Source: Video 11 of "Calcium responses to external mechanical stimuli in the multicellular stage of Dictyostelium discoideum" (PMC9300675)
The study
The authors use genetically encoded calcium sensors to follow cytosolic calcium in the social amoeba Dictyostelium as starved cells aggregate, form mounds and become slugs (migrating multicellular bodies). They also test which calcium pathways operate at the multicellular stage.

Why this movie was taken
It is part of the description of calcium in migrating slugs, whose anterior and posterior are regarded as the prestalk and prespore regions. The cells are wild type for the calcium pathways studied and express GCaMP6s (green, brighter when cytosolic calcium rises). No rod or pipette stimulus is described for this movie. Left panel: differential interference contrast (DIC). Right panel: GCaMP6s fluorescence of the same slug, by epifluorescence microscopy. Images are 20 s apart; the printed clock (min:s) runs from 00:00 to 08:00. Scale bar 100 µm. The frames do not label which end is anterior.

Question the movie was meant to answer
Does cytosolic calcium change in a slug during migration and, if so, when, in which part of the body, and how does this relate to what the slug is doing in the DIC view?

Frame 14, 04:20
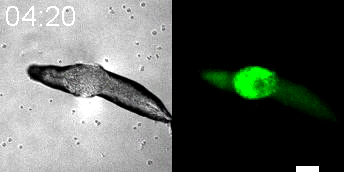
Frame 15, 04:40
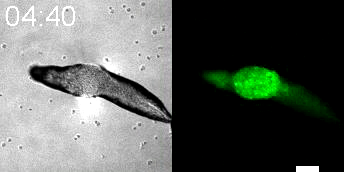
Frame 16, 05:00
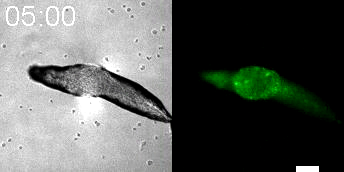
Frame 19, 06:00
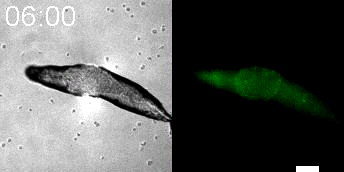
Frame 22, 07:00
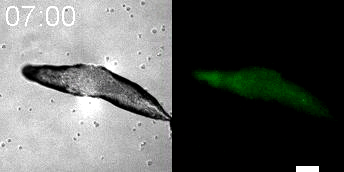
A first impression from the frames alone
The calcium response ends although the altered contact surface persists for over three minutes. Seen: GCaMP6s leaves saturation by 04:40, has lost most of its rise by 05:00-05:20, then declines slowly to about the level of its surroundings by 07:00. The exposed DIC texture and bright flank zones stay to 08:00 and no second burst occurs. Inference: cells respond to the onset of contact and then adapt, through channel closing or desensitisation, store depletion, or a brief strain that relaxes. The fast-then-slow decay could reflect asynchronous cells, slow sensor unbinding or some bleaching.

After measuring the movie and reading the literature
Calcium burst fades while slug stays touching
In one crawling slime-mould slug that settles onto a surface, calcium in the touching cells jumps and returns to rest within about three minutes while the altered contact area stays visible, but the force on the cells was not measured, so it is untested whether the cells adapted or the push simply ended.

What adaptation needs, a load that persists, could not be tested: no movie measures force or strain. The one optical proxy I could test leaned against adaptation.

In this one slug a broad contact appears at 04:20. The dark body border disappears over an oval patch, bright zones appear on both flanks, and patch GCaMP6s jumps from 51.7 to a clipped 225. The paper identifies contact with the agar surface (Fig. 2e).

The observation holds, 1 event in 1 slug. Relative to 04:40, 35% of the rise remains at 05:00, 18% at 05:20, 7% at 06:00 and none by 07:00. The flank brightness and lost border remain to 08:00. No second burst follows. Bleaching, drift, focus and clipping cannot account for it.

Other movies agree partly. In Video 10, the other natural contact, the tip signal falls within about a minute while contact texture stays, but then creeps from 38 to 49, without a valid baseline. The main burst ends with a pipette still present in 2 of 2 movies, yet Video 14 re-brightens to a quarter of peak. In Video 13 the visible pipette shaft shifts, so constant load is not shown.

The adaptation reading is therefore only partly supported. Contact that looks unchanged is not unchanged force. Patch DIC brightness was still settling as calcium fell: 39-54% of its late change remained at 05:00 in 7 of 7 overlapping sub-regions, against 27-51% of calcium. This may be coincidence between short falling series, but it keeps a brief attachment strain alive. Conversely, the tip, which recoiled 10-12 pixels, recovers slowly. Fluorescence outside the patch also rose and fell, so decay is not special to visibly touching cells. I put cell-driven termination at about 50% and brief strain at about 42%. Channel closing, store depletion, pumping and sensor kinetics are untested.

The source paper plots this decay (Fig. 2f), shows transient rod and pipette responses (Figs 3-5) and admits that stimuli were not quantified. I did not find it comparing decay with continuing contact. The nearest known result is in single Dictyostelium cells: loading gives calcium that returns nearly to baseline in 20-25 seconds, while blebbing lasts as long as load is maintained (PMC7007555). What is left as new is a slug-level timing comparison in one event, useful mainly as a reason to apply calibrated maintained and repeated loads.

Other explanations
1. Brief stimulus: attachment strain or pressure relaxes within about a minute, and the lasting DIC look is passive flattened or wetted geometry. For: patch DIC settling parallels calcium in 7 of 7 overlapping sub-regions. In Video 10 tip DIC also settles (113, 116, 118) within two frames, before and during the calcium fall. Against: contact width, border loss and flank halo do not decay with calcium, and tip recoil recovers slowly. DIC brightness is not a strain readout, and short monotone series look alike. About 42%. Not excluded; it is the first reader's own refutation condition.
2. Bleaching or clipping makes the decay. Against: flat 4-min baseline, return to baseline, decay continues after clipping. About 3%.
3. Focus or thickness change makes the rise and decay. Against: the optical step persists while fluorescence returns. About 3%; may contribute to the rise.
4. Slow sensor unbinding or asynchronous cells shape the tail: at 05:00, pixels had 15-61% left (p10-p90). Compatible with either main reading.

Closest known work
PMC7007555 (opened, keyword passages) is the nearest idea: single aggregation-competent cells under 400 Pa, n=15; FRET ratio 1.0 to 1.6, back to 1.1 in 20-25 s; blebbing persists while load is maintained. Same: transient calcium with a persistent mechanical state. Differs: single cells, calibrated load, Piezo-dependent; here a slug, unmeasured contact, tail of minutes. I did not check how long load was held in the calcium traces.
PMC9300675 (source, opened): same movie; plots rise and decay; does not set it against continuing contact.
PMC3919814 (opened, keyword passages): PKD2 in shear-flow motility; cytosolic calcium could not be measured.
PMC8415421 (not opened; abstract opening): transient signalling on shear flow.
Left as new: only the slug-level side-by-side timing of calcium decay and persisting contact optics.

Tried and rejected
Bleaching, clipping, drift and focus as the cause of decay. Tip detector of a check failed after frame 14 (x about 95) and was replaced in a check. Brightness-dependent width in a check (35.8 falling to 30.8) rejected as a footprint measure; edge positions stay at 66-68 and 98-99 except top edge 71 at frame 24. Optical flow showed no clear strain relaxation (patch divergence -0.005 to +0.012, no trend), but was not validated on a known strain, so it excludes nothing. Video 10 wide ROI (31% left at +260 s) mixes tip with later-responding neck cells. The pipette-position test in Video 13 is a crude dark-column threshold; the shift may be movement or focus.

